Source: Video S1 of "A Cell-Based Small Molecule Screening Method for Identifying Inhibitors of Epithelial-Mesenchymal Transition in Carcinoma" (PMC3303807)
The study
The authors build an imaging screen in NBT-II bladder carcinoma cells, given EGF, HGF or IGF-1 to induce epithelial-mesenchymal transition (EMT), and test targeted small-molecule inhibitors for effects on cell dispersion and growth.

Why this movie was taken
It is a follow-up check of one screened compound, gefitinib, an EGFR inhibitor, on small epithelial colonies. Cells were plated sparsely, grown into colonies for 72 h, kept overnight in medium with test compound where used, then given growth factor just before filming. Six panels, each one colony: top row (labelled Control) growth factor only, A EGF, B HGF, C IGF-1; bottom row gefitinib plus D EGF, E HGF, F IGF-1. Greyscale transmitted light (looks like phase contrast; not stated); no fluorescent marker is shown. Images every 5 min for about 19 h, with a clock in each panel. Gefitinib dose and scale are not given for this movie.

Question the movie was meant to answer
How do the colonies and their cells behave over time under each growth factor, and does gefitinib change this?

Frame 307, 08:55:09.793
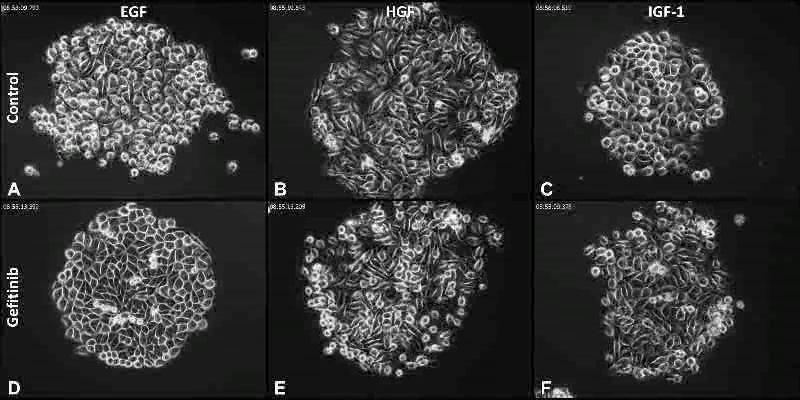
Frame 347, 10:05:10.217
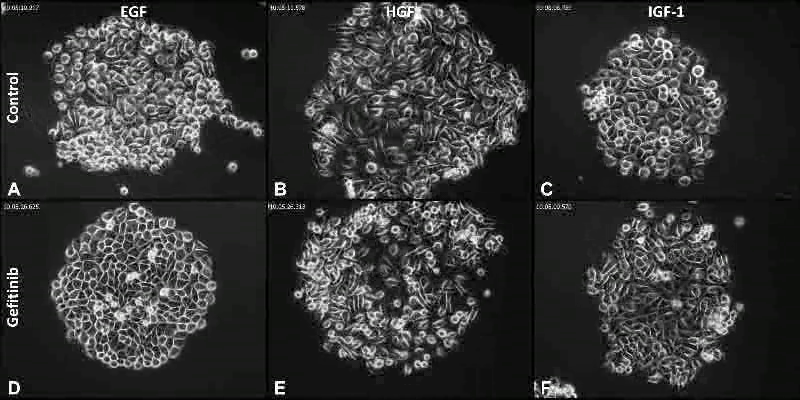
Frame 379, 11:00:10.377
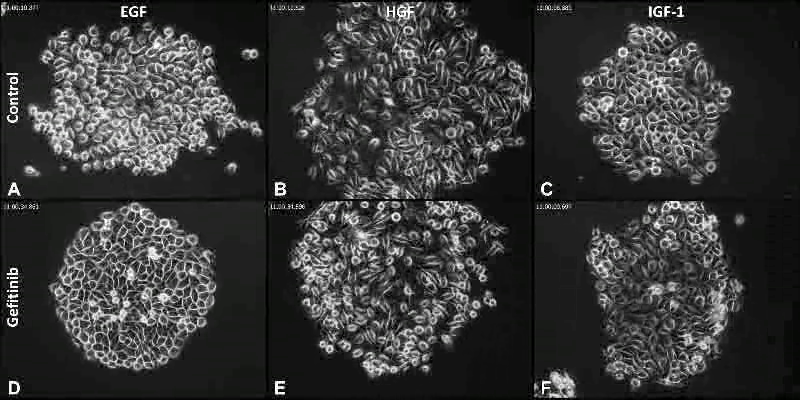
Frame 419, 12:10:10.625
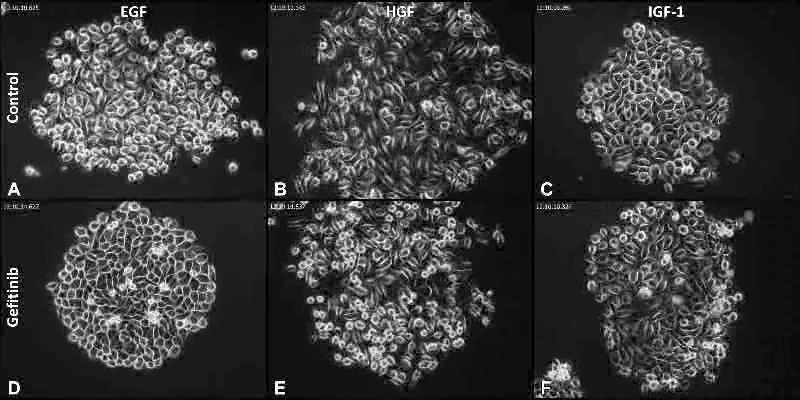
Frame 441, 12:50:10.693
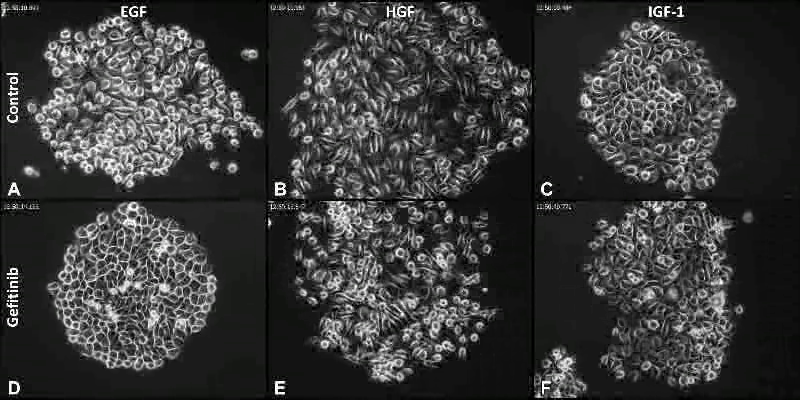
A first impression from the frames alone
Slender cells form radial asters in three colonies, long-lived under gefitinib-EGF and brief under HGF. Seen: spindle cells point at a common spot in the HGF control near frame 316 and in the gefitinib-HGF colony near frames 573-576, where a fan of long cells radiates from one place and is gone by frame 591. The gefitinib-EGF centre holds a similar converging pattern for hours inside a tight polygonal rim. The notes describe convergence only in the gefitinib-EGF colony and describe HGF order as parallel streams. Established: elongated cells in dense layers can form orientational defects, and in other epithelia neighbours elongate toward a cell being extruded. Inference: the HGF asters may be passing defects of a fluid spindle layer, while the slow gefitinib-EGF layer may hold one in place through crowding or a persistent pulling or extruding centre.

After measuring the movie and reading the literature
Cell fans come and go in tumour colonies
In one of three colonies named, slender tumour cells formed a clear star for about half an hour; in a second, gefitinib-treated colony a half-fan returned near one spot for hours, in a layer whose whole cell pattern changed slowly.

When cells in a dense layer become slender, several may by chance point at one spot. The first reader saw such asters in three colonies: brief under HGF, long-lived under gefitinib plus EGF.

First, the limits. I measured cell speed only in gefitinib-EGF, so arrest in other colonies was not tested separately from pattern persistence. There is no marker for pulling, extrusion or death, and defect charge was unstable. Mechanism is therefore untested.

What is seen: one of the three sites is a clear brief aster. In the HGF control it is visible near frames 309-323, beats all 100 shuffles in three of five tested frames, misses at 313 and 317, and has a tracked run of about half an hour. The named gefitinib-HGF site shows a partial fan with an ordinary score. In gefitinib-EGF a half-fan appears from about frame 201, before the stated start, and returns near one place until about frame 519, with a score that rises and falls. It beats the null in two of five single frames and in none of eight averaged windows. 'A recurring half-fan' is as far as this goes; the detector can miss half-fans, so the weak score does not disprove it.

The lifetime contrast belongs to the layer more than to the fan. The radial-score map of gefitinib-EGF stays correlated over three hours (0.39), while the other five panels do not (0.03-0.08). Across movies, 10 of 21 panels are persistent (0.24-0.54) and 11 are not, and persistent ones occur under several inhibitors. The longest-lived radial spot in gefitinib-EGF is off-centre. Slow rearrangement is the simplest account. Against it, three persistent colonies nearly double in area, one non-persistent colony grows less than they do, and static grain may inflate the SRC-inhibitor values.

A pulling or extruding centre lacks support: flow toward the focus is weak, then outward. Bright rounded cells do gather there, but could be dividing, extruding or debris. Crowding may contribute; density was not measured.

No other movie gave a clear central fan (0 of 5), and some controls are the same recording.

The passages, figures and supplement text I opened do not discuss cell orientation; the Figure S2 image, Figs 2-3 and the tables were not opened. The nearest papers opened model frozen solid-like layers and transient defects. What is left is a modest example in two colonies. Uncompressed images with segmented cells, replicate colonies, and caspase-3 and actin stains would test the centre.

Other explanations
1. Persistent pulling or extruding centre in gefitinib-EGF, 1 colony (about 8%). For: bright round cells increase in the core (bright fraction 0.04 at frame 129, 0.13-0.14 at 335 and 501) and sit at the fan tip at 315-345; the focus recurs at one place. Against: flow toward the focus at 231-335 is weak (-0.019 px/step, 10th percentile) and is outward at 335-560 (96th-99th percentile). Moving bright cells may drive that estimate. Extrusion, division and debris cannot be told apart; no death, actin or myosin marker exists.

2. Crowding holds the fan (about 30% as a contributor, compatible with the main explanation). For: core texture is finer than the ring at frame 1 (1.32 against 1.53 px) and area grows little. Against: the core is already finer before the fan appears and approaches the ring value later (1.53 against 1.52 at 375). Cells were not segmented, so density was not measured.

3. Chance alignment picked out by eye (about 30% for the gefitinib-EGF fan, 50% for the gefitinib-HGF spot, 5% for the HGF control). For: 0 of 8 averaged windows in gefitinib-EGF beat the null and 3 of 5 single frames do not clearly do so. Against: the repeat location and 2 of 5 single frames.

4. Compression, focus or repeated frames (about 5%). Duplicates were removed and shapes span several distinct frames; blockiness limits precision, mainly in gefitinib-HGF.

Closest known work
Nearest opened: PMC11459176 (passages), a simulated cell monolayer with a solid-liquid transition, kinetically frozen arrangements in the solid state, and +1/2 defects coinciding with cell overlap. Same: low motility linked to a frozen arrangement, and defects in cell layers. Differs: a model, with no drug, colony or aster.

PMC10112887 (opened in passages): simulated extrusion near half-integer defects that appear in pairs, wander and annihilate; it cites Saw et al. 2017 for the experimental link, which I did not open. Same: transient defects. Differs: a model; no extrusion or stable charge is shown here.

PMC8478414 (abstract only): radial alignment at the boundary of confined fibroblasts as motility falls. Differs: fibroblasts, and boundary not interior.

PMC10019763 (abstract only): self-propelling +1/2 defects in myoblast sheets.

Left as new: only the example itself, a brief aster in 1 HGF-treated NBT-II colony and a recurring half-fan in 1 gefitinib-EGF colony.

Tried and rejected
Small-radius radial score: dominated by texture, with mean tangential maxima above radial ones in all 6 main panels. One-hour averages over all panels: median z for gefitinib-EGF 0.0. Long-averaged fans in other slow colonies: 0 of 6 beat the shuffled null over 5 h at p<0.05 (p=0.09-0.62); over 1 h, 1 of 6 did (MEK inhibitor D, p=0.01), at a spot near the colony edge. Inflow to the gefitinib-EGF focus: weak, then outward. Topological charge: unstable. Control panels of other movies as repeats: several are the same recording.

